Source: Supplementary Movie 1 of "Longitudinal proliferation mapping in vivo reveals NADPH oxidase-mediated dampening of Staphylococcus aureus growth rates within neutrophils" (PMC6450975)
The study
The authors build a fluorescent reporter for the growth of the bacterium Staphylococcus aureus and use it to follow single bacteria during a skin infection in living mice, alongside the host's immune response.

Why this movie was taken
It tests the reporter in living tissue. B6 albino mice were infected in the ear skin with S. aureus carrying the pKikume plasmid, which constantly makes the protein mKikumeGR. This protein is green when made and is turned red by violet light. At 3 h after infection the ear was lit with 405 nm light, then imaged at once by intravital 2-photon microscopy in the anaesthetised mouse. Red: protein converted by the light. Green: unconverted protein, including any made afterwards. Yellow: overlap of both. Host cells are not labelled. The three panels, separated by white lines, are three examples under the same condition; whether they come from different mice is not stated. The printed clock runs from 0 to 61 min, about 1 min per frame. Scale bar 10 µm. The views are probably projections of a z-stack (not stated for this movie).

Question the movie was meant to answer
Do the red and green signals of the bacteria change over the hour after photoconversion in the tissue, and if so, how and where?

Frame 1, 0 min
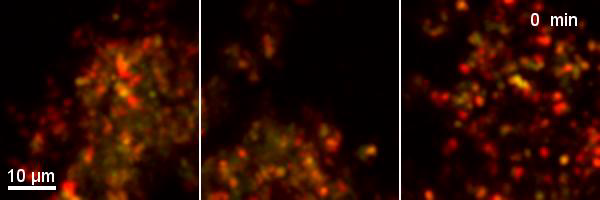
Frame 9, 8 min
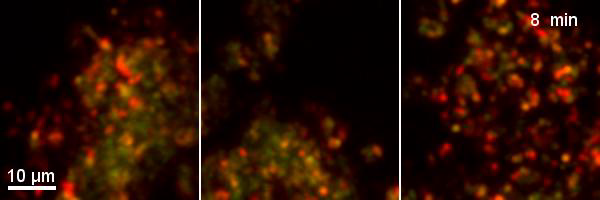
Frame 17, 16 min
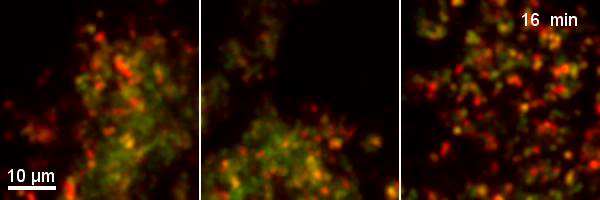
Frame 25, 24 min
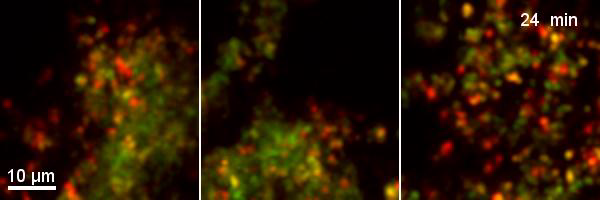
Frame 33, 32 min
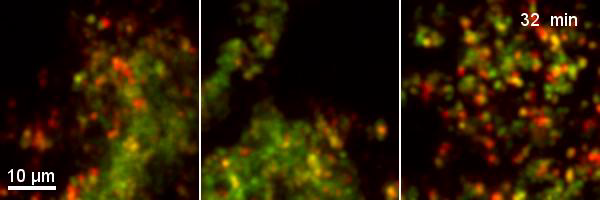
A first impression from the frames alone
Bacteria repeatedly form hooks, crescents and rings of similar size. Curved arrangements recur. The third example has a hook at its upper left from the first minutes, which by 47-54 min looks like a bright ring around a darker or more converted centre, and an inverted-U group near the left at about 10-17 min. A crescent forms in the second example by 54 min and a curved chain in the first by 61 min. Most are around 5 µm across. The notes treat some of these singly; the shared size and shape suggest a common template. S. aureus divides in successive perpendicular planes and normally gives irregular clusters, so arcs are not expected from division alone. Bacteria lining a host nucleus, vacuole or cell surface is my inference. The upper-left cluster also gains unconverted protein strongly, so if it is inside a host cell its bacteria would still be synthesizing.

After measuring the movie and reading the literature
Bacterial hooks and rings: no clear excess
Curved groups of bacteria are visible in the infected mouse ear, but scattering the same spots at random gives about as many curves with a similarly broad range of sizes, so this movie gives no clear sign that they follow a shared host-cell template.

What cannot be tested comes first: host cells are unlabelled in this movie, so nothing here shows what lies inside a curve, and no single arc was tested against chance on its own.

Staphylococcus aureus cannot swim and usually grows as irregular clumps, so rings of equal size in living skin would hint that the bacteria lie along something in the host. The four named shapes can be seen: a hook at the upper left of the third field, an inverted U, a late crescent in the second field and a curved chain in the first.

Are they more than the eye picking curves out of crowded spots? An arc detector found 36 of 36 planted arcs. I moved and rotated each bacterium-sized patch at random. Without movement the real count came back in 15 of 15 panel-frames; real arcs exceeded the highest shuffle in 0 of 15, and totalled 98 against 140 and 125. Sizes were similarly broad, 4.7 ± 1.3 µm real and 4.9 ± 1.4 µm shuffled, and lasting arcs were no commoner. A second null, using smooth spots, leans the other way: 250 arcs at real positions against 225.5 at moved ones, higher in 11 and lower in 6 of 21 panel-frames. A small excess is therefore not excluded. In the other movies, 1 of 8 panel-frames of movie 2 exceeded all shuffles and 0 of 6 frames of movie 3. There, 5 of 50 arc centres held strong neutrophil signal, about the chance rate, though two of the five were very bright.

So no shared template is supported; crowding in a 40 µm projection is the likeliest cause, by inference. Fig. S3 also shows that the three fields are regions of one recording, so recurrence across them is not recurrence across mice.

The upper-left cluster's green does rise strongly, and it ends greener than 93% of bright places. But its red, which should not be newly made, more than doubles too, and the cluster alone dims in ten scattered frames, as an object near the limit of focus would (inference). Its red-to-green ratio falls 4.5-fold, against 4.2-fold in the mid-field: close to ordinary recovery. It shifts about 4.5 µm; tissue shift and carriage by a host cell cannot be told apart.

The paper does not mention arcs in the parts read, and its neutrophil images show irregular groups. Searches found no report of such arcs. One crescent remains open; a host label would settle it.

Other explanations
1. Bacteria line a host cell, vacuole or nucleus (common template): cannot be tested in movie 1, no host label. About 12% as the cause of most arcs, perhaps 25% for the panel 2 crescent alone (inference). For: the crescent is smooth, appears late and keeps its form for most of frames 55-62; the +11% lean of one null; neutrophils with bacteria at 3-4 h. Against: 0/15 excess over patch shuffles, no distinct size; in movie 3, 5 of 50 arc centres (one more at the threshold) exceed the frame's 90th percentile of excess red, about the 10% expected by chance. Two of those 5 are very bright in red (246 and 211), consistent with single arcs around or over a neutrophil. That is one movie and sees only neutrophils.

2. Slice-by-slice smear of moving objects drawn as an arc: under 10%, untested; possible for the crescent, not for the hook present from frame 1.

3. Division geometry making curved chains: under 10%, untested.

4. Strong green gain means vigorous synthesis inside a host cell: about 5%. For: greener than 93% of bright places at the end. Against: it also started greener, red rises too, and the ratio recovers at about the ordinary rate. Focus or depth change as the reason for the brightening is inferred.

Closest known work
Nearest: PMC6450975 (source, opened): same fields, and uptake by neutrophils; no account of curved groups in what I read. PMC8078660 (passages read): S. aureus in zebrafish neutrophils sits in spacious Lc3-ringed vesicles; there the host marker forms the ring, the bacteria do not. PMC6299164 (passages read): replicating S. aureus in macrophages in culture; no arc geometry in those passages. PMC8435793 (passages read): mouse ear, labelled phagocytes and S. aureus, intravital; no arcs in those passages. PMC7427965 (opened, word search returned nothing; abstract only): division planes are not in regular three-plane order, so irregular shapes are less surprising than the first reader assumed. Five searches found no report of arc-shaped groups. What is left as new: nothing established.

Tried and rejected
Gaussian-spot null compared with raw images: rejected as a direct test because the unmoved redraw also loses most arcs; kept as unmoved v moved redraw, which leans +11% against my reading. First patch-null script failed on padding. Whole-panel drift in a check included text and scale bar; redone by region in a check. Fixed-window green for the upper-left cluster (about 2-fold) was misleading because the cluster moves; tracked instead, though the tracked value is compared with untracked places, which favours the cluster. Carriage of the cluster by a host cell: a nearby orange spot followed from frame 26 also ends lower and to the left (its track wanders and may switch objects), so local shift of that corner is as likely; undecided. Dark gaps in panel 1 were detected at the relaxed cut-off in 14/18 and 8/18 late frames, but positions jump; not tested against chance or pursued.

